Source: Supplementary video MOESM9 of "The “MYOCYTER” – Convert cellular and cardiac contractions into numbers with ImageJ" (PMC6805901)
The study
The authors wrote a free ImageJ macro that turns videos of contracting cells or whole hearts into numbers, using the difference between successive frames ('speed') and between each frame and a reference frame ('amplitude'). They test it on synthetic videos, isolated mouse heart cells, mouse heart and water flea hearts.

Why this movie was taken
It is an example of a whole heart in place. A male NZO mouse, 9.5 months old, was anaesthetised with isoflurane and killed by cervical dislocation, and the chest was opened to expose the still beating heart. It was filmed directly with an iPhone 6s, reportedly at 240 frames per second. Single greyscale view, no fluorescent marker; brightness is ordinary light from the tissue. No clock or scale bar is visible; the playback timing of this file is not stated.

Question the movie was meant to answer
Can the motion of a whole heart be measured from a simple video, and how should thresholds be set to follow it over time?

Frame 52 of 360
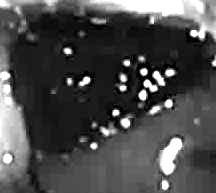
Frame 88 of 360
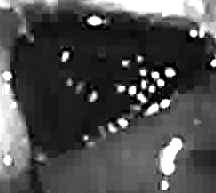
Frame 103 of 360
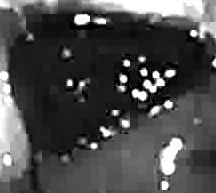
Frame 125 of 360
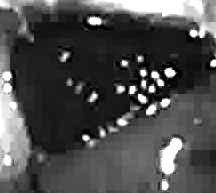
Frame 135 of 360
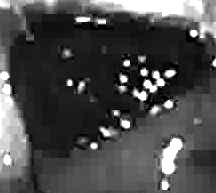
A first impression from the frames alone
Late wall movement is strong after only some beats, as if a second chamber answered some impulses and missed others. Frames and notes: after recoil the left edge bows inward again, clearly after beats 1, 4 and 6, less after 5, slightly after 2 and 3, and by about a third after beat 7. At similar delays after onset the upper-edge glint is still faint in beats 1, 4 and 6 (frames 52-62, 195, 308) but already back in beats 2 and 7 (frames 103, 360) and returning in 3 and 5 (frames 135, 247). Late glint return after beats 1, 4 and 6 would fit dropped conduction (3:1, then 2:1). Established knowledge: oxygen shortage can impair atrioventricular conduction. Inference: if this is an atrium, the late movement could be a ventricle contracting only after some beats. The graded movement and beat 7 (clear bowing, early glint) argue against strict all-or-none conduction, and elastic rebound remains possible.

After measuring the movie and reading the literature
Graded after-movement following beats of exposed heart
In a film of a dying mouse's exposed heart, the wall makes a second small movement about 13 frames after a beat starts, strong in three of seven beats, about half as strong in two and nearly absent in two, so the film alone does not show that a second chamber skipped beats.

The deciding tests, an ECG or both chambers in one view, cannot be run on this file. What follows separates movement from cause, in seven beats of one heart.

A dark chamber contracts seven times in an opened mouse chest. After recoil its left edge moves inward again, by 0.92, 0.14, 0.18, 0.76, 0.55, 1.17 and 0.80 px for beats 1-7, peaking 12-15 frames after onset; quiet windows never exceed 0.09 px. Seven of seven exceed that null, beats 2 and 3 barely.

The late movement is not simply a smaller main twitch. Main twitches match each other closely (cosine 0.94-0.98), but late motion matches its own main twitch only at 0.20-0.58. With the glint excluded, beats 5 and 7 share the late pattern of beats 1, 4 and 6 (cosine 0.78 and 0.82) at 0.45-0.46 of its strength. Beats 2 and 3 show little of it (0.21 and 0.12; null at most 0.06). The count is therefore 3 strong, 2 intermediate and 2 weak.

This weakens strict dropped conduction, which would leave beats 5 and 7 without the movement. It does not dispose of it. The upper glint separates 1, 4 and 6 (23-29 frames to return) from the rest (13-15), and that split is unlikely under one normal distribution (P=0.032, uncorrected). Three other measures do not favour two groups (P=0.10-0.55), with little power at n=7. The widest gap in late flow also separates 1, 4 and 6. Published Fig. 4A shows shoulders after some beats, skipped on others, and one long interval followed by none (by eye).

Late flow follows the preceding interval (rho 0.93, n=6) and late size follows main-beat size (rho 0.95, n=7), but the size measures share pixels and glint delay does not clearly follow the interval (rho 0.61, p=0.20). Beats 5, 6 and 7 have nearly equal twitches yet unequal late motion (0.31, 0.50, 0.31 px), so filling or recoil alone is strained and some beat-to-beat memory is suggested.

I favour a graded, rhythm-dependent second event (about 52%) over intermittent conduction (about 28%), recoil (15%) and artefact (5%). The chamber is unidentified, and adjoining grey tissue shows no clear late contraction. Two other movies opened have no mouse heart. The nearest paper opened reports increased kinetic energy after AV block in video-tracked hearts. Either mechanism would be ordinary in a heart deprived of oxygen; that is established knowledge, not tested here.

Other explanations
1. Intermittent atrioventricular conduction (3:1 then 2:1): about 28%.
For: glint splits 3 versus 4; late motion differs in pattern from the main twitch, as a second chamber would; peak delay of 12-15 frames, about 50-60 ms if 240 fps applies; in Fig. 4A shoulders at about 4.13 and 4.60 s flank a beat without one, and the beat near 8.0 s has none despite a long interval (by eye).
Against: 2 of 4 supposedly dropped beats (5,7) carry the same motion pattern at about 0.45 strength; a two-group split is no better than one normal distribution in 3 of 4 measures (late flow P=0.18, edge 0.55, strip 0.10), though n=7 has little power; the adjoining grey tissue shows no clear all-or-none late signal. Conducted beats of unequal strength could still produce grading.

2. Elastic rebound or slow relaxation of the main twitch: about 15%.
For: late size rises with main-beat size.
Against: late pattern only partly resembles the main twitch (cosine 0.20-0.58); equal twitches in beats 5-7 give unequal late motion. A passive recoil need not copy the twitch, so it is not excluded.

3. Compression or glare artefact: about 5%.
For: block compression, nonlinear glint, edge ranking threshold-dependent.
Against: motion field without the glint gives the same result, null at most 0.06.

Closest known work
Nearest paper opened: PMC5387404 (matching passages), video kinematics of in situ rat and human hearts. Same: open-chest beat motion from video; after a mechanically induced AV block the kinetic energy rose, attributed to greater filling. Differs: induced block and main-beat energy; the passages read describe no graded late second movement. Left as new: only the description of such a movement in one unperfused mouse heart.
PMC4226499 (opened, no matching passage): rat asphyxial arrest.
Not opened, openings only: PMC5968354 (sinoatrial tissue video); PMC4357036 (action potential alternans in ischaemic rabbit heart).
The ten searches returned no study of this movement. Hypoxic conduction failure and ischaemic alternans are established knowledge.

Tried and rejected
- Duplicate frames: none (frame 1 is flagged by construction).
- Glint as a pure threshold on displacement: only roughly. It returns at residual flow 0.27-0.44 px, a 1.6-fold spread, with differing curves between beats, so the glint's split is not fully explained away.
- Following interval versus late flow: rho -0.31, p=0.54.
- Glint delay versus preceding interval: rho 0.61, p=0.20.
- Two-group test: unlikely under one normal distribution for the glint only, 1 of 4 measures, uncorrected.
- Separate all-or-none signal in grey tissue: not found; the region is small-signal, so this is weak evidence.
- Matching the clip to Fig. 4A: failed by eye.

